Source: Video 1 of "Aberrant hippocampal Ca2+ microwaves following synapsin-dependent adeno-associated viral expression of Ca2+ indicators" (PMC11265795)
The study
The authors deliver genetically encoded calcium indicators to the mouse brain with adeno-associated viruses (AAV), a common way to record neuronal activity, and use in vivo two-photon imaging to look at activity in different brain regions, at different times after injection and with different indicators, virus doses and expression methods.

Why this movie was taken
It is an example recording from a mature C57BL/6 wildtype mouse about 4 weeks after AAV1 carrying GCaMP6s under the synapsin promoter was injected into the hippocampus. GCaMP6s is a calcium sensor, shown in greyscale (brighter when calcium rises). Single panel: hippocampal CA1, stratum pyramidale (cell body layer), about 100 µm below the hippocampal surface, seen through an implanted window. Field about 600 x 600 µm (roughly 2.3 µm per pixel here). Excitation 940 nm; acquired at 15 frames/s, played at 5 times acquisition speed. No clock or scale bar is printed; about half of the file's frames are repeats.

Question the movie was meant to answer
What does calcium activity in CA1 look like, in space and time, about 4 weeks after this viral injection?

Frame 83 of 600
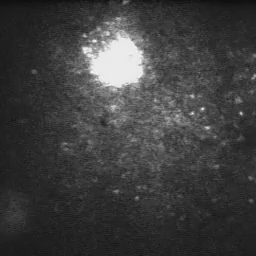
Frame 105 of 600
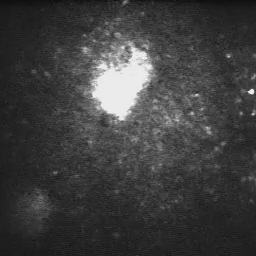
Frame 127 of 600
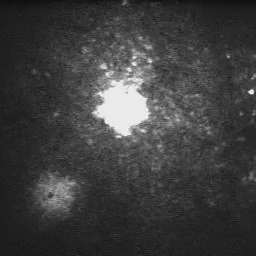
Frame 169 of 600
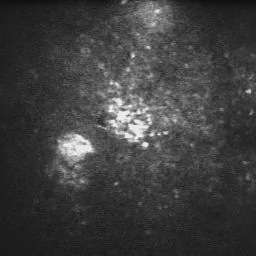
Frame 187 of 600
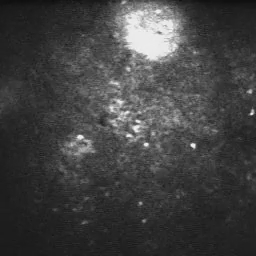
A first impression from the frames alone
Waves travel as compact bumps, not expanding rings: possible near-critical wave segments. Seen: each active group stays a blob of roughly 85-150 µm. It moves mainly one way, can veer, shrink, stall and die, and does not open into a ring, plane wave or spiral within the field. Known: a strongly excitable sheet with refractoriness usually gives expanding rings or curling ends, while finite wave segments exist near the edge of excitability or when surround inhibition confines them. Inference: this CA1 may sit close to the propagation threshold, with surround inhibition keeping the bump compact. That would explain the steering, stalls, relaunches and spontaneous deaths together. The notes describe these shapes but do not name this regime.

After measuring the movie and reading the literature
Hippocampal calcium waves travel as compact wandering patches
In one mouse hippocampus carrying a virus-delivered calcium sensor, all five waves tracked crossed the tissue as compact patches rather than rings, and two of them stopped in front of tissue that later waves crossed, but why they stop or stay compact was not tested.

The decisive tests of the near-threshold idea, changing excitability or inhibition and imaging in volume, cannot be run on these files. Two weaker tests went against it: there is no clean critical size, and waves curl in 3 of 5 other movies.

What is seen is sound. All five waves tracked in this movie travel as solid patches. At a mid threshold the three large ones are mostly 120-151 µm across and the two smaller ones 76-124 µm. They have no substantial hole at usable thresholds, while the same test finds a synthetic ring. Size is soft because cores are saturated: a low threshold gives 164-204 µm, and the authors' raw-data diameter is 200-300 µm. Length along the path largely reflects a long calcium signal, so limited transverse width is what needs explaining.

All five other movies show patches without an expanding ring, but straight travel is not general. Videos 2, 3 and 5 turn by 247, 284 and 140 degrees, and Video 3 loops back to 38 µm from its start. Some of those mice carry an epilepsy mutation.

The most informative result concerns where waves stop. Waves 1 and 3 both halted with the tissue 20-40 µm ahead almost silent since the movie began, and later waves then activated 80-100% of it, whichever of four thresholds is used. The silence lasted longer than the shortest revisit interval between these two waves. So neither permanently unresponsive tissue nor recorded refractoriness explains these two stops. The other three waves ended where other waves recruited 0-20% of the tissue ahead; they do not test the idea, and fixed limits may apply there. Off-plane waves, silent recovery and brain state remain possible.

Sparse cells are less active 60-150 µm from a patch than far away. This hints at surround suppression, but it is weak early on, smaller in the nearest ring, has no matching dip in background fluorescence, and could reflect brain state.

Waves 1 and 3 stop while still broad and then fade, unlike segments that retract from their ends. Curling elsewhere would place that tissue above the rotor boundary of the standard theory.

The paper already reports confinement and 'no concentric expansion' and leaves mechanism open; all its figures were viewed. Inhibition-confined and refractory-bounded waves are established ideas for migraine and retina. The shape is therefore real and largely reported. The near-critical, surround-inhibited regime is possible, at about 20%. What is left as new is the stop-site result in two waves of one animal, testable in the authors' public raw data.

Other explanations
1) Ordinary excitable wave shaped by refractory tissue, as in retinal waves; about 30%. For: paths curl and loop in Videos 2 and 3; revisits never sooner than 61 frames. Against: 2 of 2 testable stops faced tissue silent for longer than that. Silent refractoriness and waves before frame 1 or off-plane stay possible. 2) Fixed patchy expression or excitability; about 15-20%. For: titre and density dependence; waves 1 and 3 share a route; waves 2, 4 and 5 end where little was recruited by another wave. Against: the stop lines of waves 1 and 3 were crossed later. 3) Section or sensor effect as main cause; about 10%. Length along travel is speed times a 20-46 frame activation, partly GCaMP6s decay; corner patches are blurred; cores saturated. Does not explain limited transverse width in the sharp field. 4) Brain state: sparse-cell activity and patch area vary together (rho -0.63); could drive stops as well; untested. 5) Spreading depolarisation: <5%; the authors report no concentric expansion and no post-wave depression.

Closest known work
Nearest: PMC11265795 (opened, source) reports the same waves, their confinement and lack of concentric expansion. Nearest theory: PMC3717144 (passages opened), localized transient wave segments from mean-field inhibition near a saddle-node, for migraine; same idea, far larger scale, no hippocampal data. PMC2659426 (passages opened): retracting segments in weakly susceptible cortex, with rotor and propagation boundaries; there segments shrink from open ends, whereas two waves here stop while still 101-120 µm wide, and waves in other movies curl. PMC4256014 (passages opened): retinal waves bounded by refractory tissue, and criticality; similar bounded slow waves, different tissue. PMC4350394 and PMC5784157: search listing only. Left as new: the stop-site result (2 waves), the looping paths as measured, and a tentative zone of reduced cell activity. None of my searches returned a paper applying this regime to these CA1 waves.

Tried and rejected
Repeated frames: none decoded. Hidden ring: not found at thresholds 15-60; speckle holes at 90-120. Critical size: rho 0.27 between size and later new area (n=58 overlapping samples, 5 waves, autocorrelated); small patches halt more often mainly because they are already dying, and many patches of 65-110 µm advance. Baseline dip around patches: not found. Recorded refractoriness as cause of the stops of waves 1 and 3: not supported at four thresholds. Video 6 in-field birth: grows from 27 to 169 µm, mainly downwards, so a small start can survive.

